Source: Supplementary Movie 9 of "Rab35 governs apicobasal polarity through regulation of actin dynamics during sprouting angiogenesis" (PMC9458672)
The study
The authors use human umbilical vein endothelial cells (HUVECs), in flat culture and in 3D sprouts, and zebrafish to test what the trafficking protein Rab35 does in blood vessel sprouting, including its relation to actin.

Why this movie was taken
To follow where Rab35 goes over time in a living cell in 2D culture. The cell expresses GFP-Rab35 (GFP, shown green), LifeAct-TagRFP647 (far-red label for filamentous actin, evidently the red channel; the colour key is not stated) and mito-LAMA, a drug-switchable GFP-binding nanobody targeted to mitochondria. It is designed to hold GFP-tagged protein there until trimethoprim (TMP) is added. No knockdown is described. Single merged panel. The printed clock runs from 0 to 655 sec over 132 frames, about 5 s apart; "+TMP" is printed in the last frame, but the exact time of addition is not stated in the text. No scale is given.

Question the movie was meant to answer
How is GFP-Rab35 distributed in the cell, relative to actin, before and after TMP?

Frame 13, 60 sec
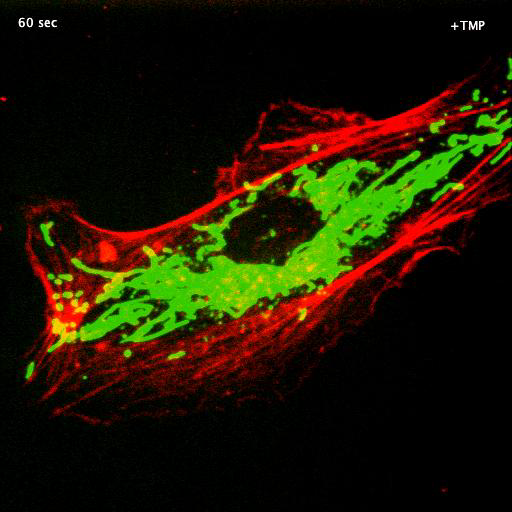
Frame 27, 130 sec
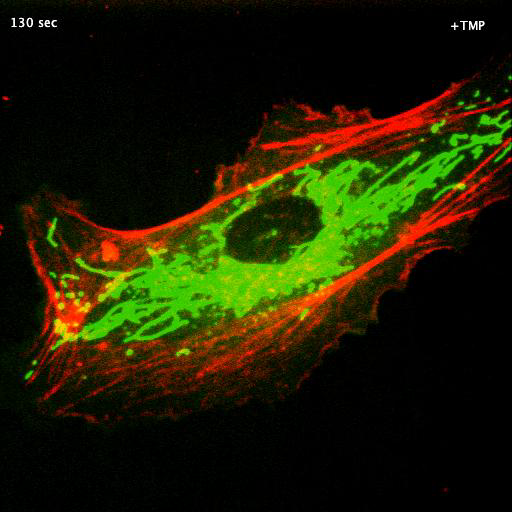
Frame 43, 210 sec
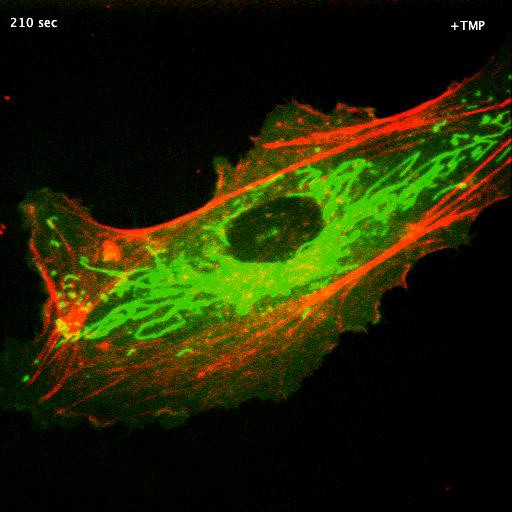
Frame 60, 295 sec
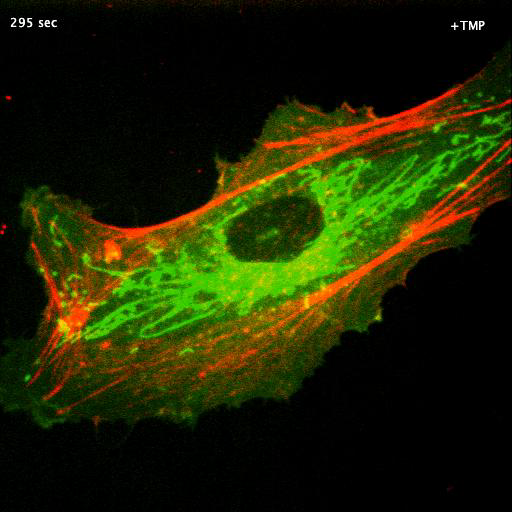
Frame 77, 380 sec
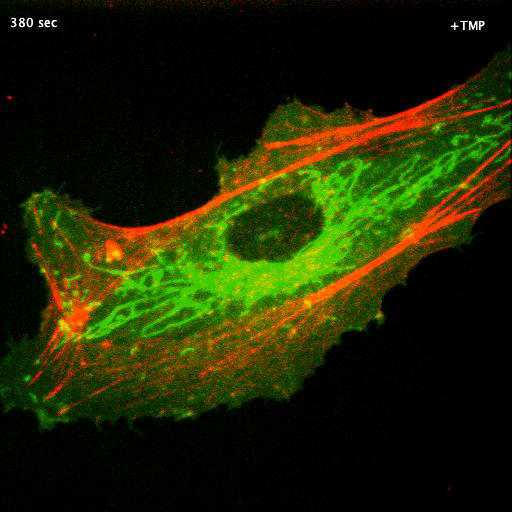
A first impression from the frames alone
Actin-rich ruffles collapse into smooth, finely spiked, scalloped edges as Rab35 arrives. Seen: LifeAct-rich folded margins hold through the first minute, then lose about half their edge signal between about 100 and 380 sec and do not return. The thick bundles stay bright, which argues against simple bleaching. The edge becomes concave arcs between fine points, with Rab35 present and little LifeAct. Known: Rab35 has been linked to Arf6/Rac-type control of cortical actin in other cells. Inference: sudden return of a large Rab35 pool to the membrane may shift the edge from protrusive branched actin to an anchored or contractile state. TMP, medium addition, light stress or normal ruffle cycling could do the same, and endogenous Rab35 is presumably working throughout.

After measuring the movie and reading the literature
Cell-edge ruffles fade after trapped Rab35 is released
When a drug frees the protein Rab35 from mitochondria in one human blood-vessel cell, the actin-rich ruffles along the cell border fade within about five minutes while the thick actin cables stay bright, but the available movies cannot tell whether Rab35, the drug, the added liquid or the light is responsible.

What is missing comes first. No movie shows vehicle, TMP with GFP alone, or cells without mito-LAMA, and there is one cell per condition. Cause is therefore untested.

What is seen: the cell begins with folded, LifeAct-rich margins on its flanks and at its narrow end. These fade. The margin's bright actin signal, corrected for green bleed-through, drops from 117 at 50 s to 58 at 330 s and stays there to 655 s; rim relative to whole cell falls from 1.66 to 1.07. Twenty-three of 32 scorable sectors lose more than 40%. Thick bundles keep their brightness, so whole-field bleaching is not the cause. Actin label just inside the edge rises, so part may be redistribution. Two details of the first reading fail: actin-channel spikes do not lastingly increase, and concave scallops are present at 45-85 s, before or at the very start of Rab35 arrival.

Timing is suggestive only. TMP is labelled from 55 s. Rab35 is detectable at the rim from about 80 s; sustained rim loss starts at 120-200 s on most measures, 70-80 s on the lowest percentile. Sector by sector, loss is not tied to arrival, and 8 of 23 sectors fade first.

Among four other TMP movies, Arp2-rich rims also fade in 3 (10, 12, 13); Movie 11 bleaches too much. In Movie 10, 10 of 18 sectors fade before Rab35 arrives; in Movie 12, 1 of 13. In Movie 13, with DENNd1c knocked down, the Arp2 rim first strengthens, rim/whole rising from 1.55 to about 2.5, and is lost only at about 300-420 s. That hints that prompt loss needs properly placed Rab35, but it is one cell, its image jumps at drug addition, and the rim does go. Light alone for 145 s leaves ruffles in Movie 6, with a 10% drop.

The paper uses this movie only to show Rab35 reaching the periphery and avoiding long-lived F-actin; Fig. 6f stops at +2 min. It does not report the loss in the passages read. It argues from knockdown that Rab35 limits Rac1 and RhoA, so the direction fits, although constitutively active Rab35 increased protrusion and retraction, and in fibroblasts Rab35 induces circular dorsal ruffles.

Verdict: ruffle loss is real in this cell and similar Arp2 rim loss recurs; attribution to Rab35 is open.

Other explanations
1. TMP, vehicle or medium addition, or a focus/flow disturbance (about 35%, not below release). For: 4 of 4 cells with a readable rim marker (9, 10, 12, 13) lose it some minutes after addition; Movie 13 jumps in red signal and visible area exactly at addition (area 594 to 855 x100 px), Movie 9 shows a lateral jump; Movie 10 starts early. Against: delays differ widely, and Movie 13 keeps a strong rim for about 4 min in the same drug. No vehicle movie.
2. Light stress (about 20%). For: continuous time-lapse illumination; strong red bleaching in Movies 11 and 12; Movie 6 rim falls about 10% in 145 s. Against: its ruffles remain, but 145 s cannot exclude a 5-min effect.
3. Ordinary ruffle cycling (about 10%). For: single sectors brighten and fade before TMP; only 55 s of baseline. Against: 23 of 32 sectors lose signal and stay low.
4. Pure artefact: bleaching, bleed-through, display scaling (about 5%). Against: bundles hold, loss survives unmixing and normalisation and is visible in raw red.
5. A variant of the Rab35 reading, not separable here: release of partners held on mitochondria with Rab35. The paper shows ACAP2 is pulled there by Tom20-Rab35. Untested by this movie.

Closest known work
NEAREST, opened: PMC9458672 (source). Same cells and movie; brake on Rac1/RhoA from knockdown. What is left as new: only the timed, acute ruffle loss after release, cause untested.
Opened: PMC5902610. RAB35 is necessary for growth-factor-induced circular dorsal ruffles and sufficient to induce them through p85/PI3K in fibroblasts; its loss had no effect on lamellipodia. Same protein and ruffling; opposite direction, dorsal rather than marginal, slow induced expression.
Abstract only: PMC4502309 (Rab35/ACAP2 and ARF6 cycling in macrophage phagocytosis; GTP-locked Rab35 with ACAP2 inhibits; similar logic, different structure). PMC5331220 (Rab35 recruits MICAL1, which depolymerises F-actin at abscission; possible route, different site). PMC7544914 (Rab35/ACAP2/ARF6-GDP promotes tunnelling nanotubes in neuronal cells; slow). PMC1939998 (Arf6 recruits Kalirin and enhances ruffling; relevant if Rab35 lowers Arf6).
Eight searches showed no paper on acute Rab35 release and marginal ruffle loss, and did not find the original LAMA paper. Only openly licensed papers, titles and abstracts, were searched.

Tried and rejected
- 'Finely spiked edges': red-only spike counts do not rise lastingly; GFP counts are unusable before release.
- Local coupling of arrival and loss across sectors: no significant correlation in Movies 9 (0.25, p=0.25), 10 (0.43, p=0.08) or 12 (0.42, p=0.15); first-crossing times are noisy and biased early.
- Movie 11 as replicate: rim and whole cell bleach together, ratio 1.54 to 1.73; uninformative.
- Core-normalised rim in Movie 12: lower percentiles become unstable as red bleaches; only the top percentiles and the rim/whole ratio show the loss.
- Movie 10 onset depends on percentile and unmixing (140 to 455 s) and a step near 340 s suggests a focus change.
- Kymographs: edge mostly stable after loss; one line missed the cell.
- Bleaching and bleed-through as the full explanation: rejected for Movie 9.

